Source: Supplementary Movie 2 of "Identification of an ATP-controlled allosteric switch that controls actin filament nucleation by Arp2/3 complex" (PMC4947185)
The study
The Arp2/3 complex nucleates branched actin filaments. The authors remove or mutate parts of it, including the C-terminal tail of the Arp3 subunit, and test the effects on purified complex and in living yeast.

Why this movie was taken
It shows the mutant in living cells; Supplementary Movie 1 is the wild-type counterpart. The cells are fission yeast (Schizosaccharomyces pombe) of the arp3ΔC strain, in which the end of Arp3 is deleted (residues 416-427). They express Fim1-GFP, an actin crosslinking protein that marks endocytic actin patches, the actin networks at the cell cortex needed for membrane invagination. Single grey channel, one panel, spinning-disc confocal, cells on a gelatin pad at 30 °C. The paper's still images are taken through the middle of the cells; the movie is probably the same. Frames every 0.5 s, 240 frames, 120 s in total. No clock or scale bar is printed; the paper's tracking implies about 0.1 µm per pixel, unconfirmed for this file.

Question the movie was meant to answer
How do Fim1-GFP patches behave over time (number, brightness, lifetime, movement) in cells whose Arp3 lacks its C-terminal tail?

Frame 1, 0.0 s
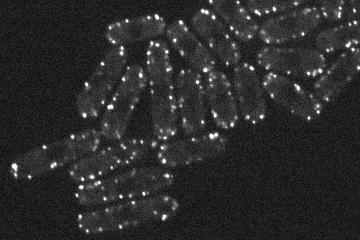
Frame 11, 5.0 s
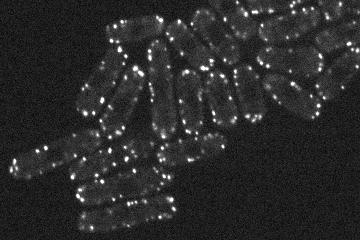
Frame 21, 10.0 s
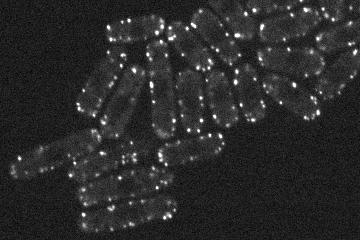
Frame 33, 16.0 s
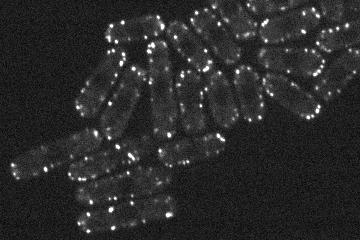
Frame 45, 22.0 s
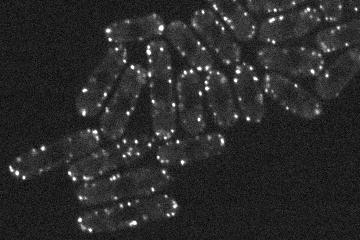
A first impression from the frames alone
Similar patch density with shorter lifetimes implies that mutant cells start patches more often. The notes report similar patch density per cell area in both strains, but a median isolated-patch lifetime of about 10.5 s in the mutant and 14.5 s in wild type. At steady state, number equals initiation rate times mean lifetime, so initiation per area should be up by roughly 1.4-fold. Nothing trends over 120 s, which supports steady state. Losing an autoinhibitory Arp3 tail could raise initiation directly, or faster disassembly could free actin and Arp2/3 for new sites. The rate itself is inferred, not counted. It relies on medians from isolated patches, and crowded wild-type tips are undercounted.

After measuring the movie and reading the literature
Wild-type and mutant yeast movies appear swapped
The "mutant" movie seems to start more actin patches, with shorter lives, but the paper's own mutant picture is the opening frame of the movie captioned wild type, so the two captions are probably swapped and the inference runs backwards.

Fission yeast take up membrane at cortical actin patches that appear, brighten and vanish in some ten seconds. The first reader noted equal patch density but shorter lifetimes in the file captioned arp3ΔC, and inferred that losing the Arp3 tail makes cells start patches about 1.4 times more often.

Two tests the claim needs came out badly. Births on uncrowded sides differ by only 1.15 [0.85-1.84], and a rough flux estimate free of crowding gives 0.93 [0.73-1.15]. A coat marker and replicate movies are not available: there are 16 cells in one movie and 7 in the other.

The lifetime difference between files is real: 9.7 s over 230 isolated patches against 13.9 s over 47. Added noise, artificial crowding and a detector-free autocorrelation leave it standing. The raw birth ratio is 1.41, with 5 of 7 cells in the comparison movie below all 16 in the main one, but it falls to 1.06-1.22 at low thresholds and is limited by crowding: doubling true births in the main movie raised the count only 1.29-fold.

The genotype assignment is the larger problem. The paper states and plots longer-lived patches in arp3ΔC, about 20 against 12.5 s. The files show the reverse order. The panel printed as arp3ΔC in Figure 3a is the opening of the movie captioned wild type: 38 and 40 of 44 spots coincide in frames 1 and 2, and 12-15 by frames 40-240; the best of 4,800 placements on the other movie gives 14. Patches in the movie captioned mutant move off as often as the paper's wild type (177/230 against 86/113) and unlike its mutant (58/114). Brightness rises to its peak twice as slowly in the movie captioned wild type (4.0 against 2.0 s), the difference Figure 3e assigns to the mutant.

Some measurements do not help. The 13.9 s lifetime is nearer the paper's wild type than its mutant; movement in that file (32/47) is compatible with either; slower disassembly is not clearly seen; the wild-type panel of Figure 3a comes from neither movie. The conflict between captions and figure is seen. That the movies, not the figure, carry the error is inferred, at about 90%.

With labels corrected the argument turns round: Figure 3b,d implies the mutant starts about 0.57 times as many patches as wild type. The paper reports no initiation rate. The nearest work, PMC7707826, measured one with the same marker in other mutants. What is left as new is a warning about the labels of these two files, not a finding about initiation.

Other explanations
1. Captions correct and arp3ΔC truly starts patches about 1.4x more often: about 3%. For: captions; raw count in 5 of 7 cells; absolute lifetime of other1 near the paper's WT. Against: Fig. 3a identity, main at 9.7 s against about 20 s for ΔC, 177/230 moving, sides 1.15, flux 0.93.
2. Only the Fig. 3a panel is mislabelled and the movies are right: about 4%. For: the WT panel is from neither movie. Against: the movies' order of lifetime and width would then contradict Fig. 3d,e and the text.
3. Whole figure (a, d, e and text) reversed and movies right: about 3%. Against: several independent panels would have to be wrong; slow patches fit the reported uptake defect.
4. Independent of labels, crowding undercounts births in the other1 tips and accounts for at least half of the excess: about 60%. For: sides 1.15, flux 0.93, overlay test. Against: main is also undercounted; tip ratio 1.54 has a tight interval; number/lifetime from Fig. 3b,d also gives about 1.7x in the same direction.
5. Detection threshold or noise makes the lifetime difference: <3%; added-noise control and autocorrelation reject it. It does shift the birth ratio (1.06 at threshold 10).
6. Different true frame interval: unlikely; both captions say 0.5 s. Not testable here.
7. Pixel-scale mismatch: PSF sigma 1.34 vs 1.28 px agree, but cell widths of about 27 vs 25 px leave up to about 1.16x in area (inference), which would cut 1.41 to about 1.2.

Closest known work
PMC4947185 (source; text passages and Fig. 3 opened): same cells; number and lifetime plotted, lifetime order opposite to the file captions; no initiation rate.
PMC7707826 (nearest known method; passages opened): Fim1-GFP initiation rate in fission yeast, 0.030 patches/s/µm² in wild type, 0.0076 in dip1Δ, reduced in wsp1ΔCA. Same marker and measure, other mutants. If 0.134 µm/px (inferred from Fig. 3a for one file only) applied to both, the file captioned arp3ΔC gives about 0.033 and the other about 0.023; supportive at most.
PMC9168731 (passages): Dip1 point mutants lower initiation rate; different protein.
PMC10944109, PMC6238581, PMC6908435 (passages): yeast Arp2/3 mutants or wild-type Fim1 dynamics; no Arp3-tail initiation rate in the passages read.
Left as new: only the caption conflict.

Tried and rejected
Fig. 3a WT panel against both movies, 8 orientations, 8 scales, every 4th frame: no match. Automatic mask failed on touching and dim cells; replaced by hand-placed capsules. Threshold 10 is noise-limited in the noisier movie (noise sd 3.06 vs 1.74). A linear-flux estimate gives no excess but is not trusted in absolute value. Brightness between files not compared (display scaling, clipping). A check failed on a syntax error; the aperture profile was rerun as a check.

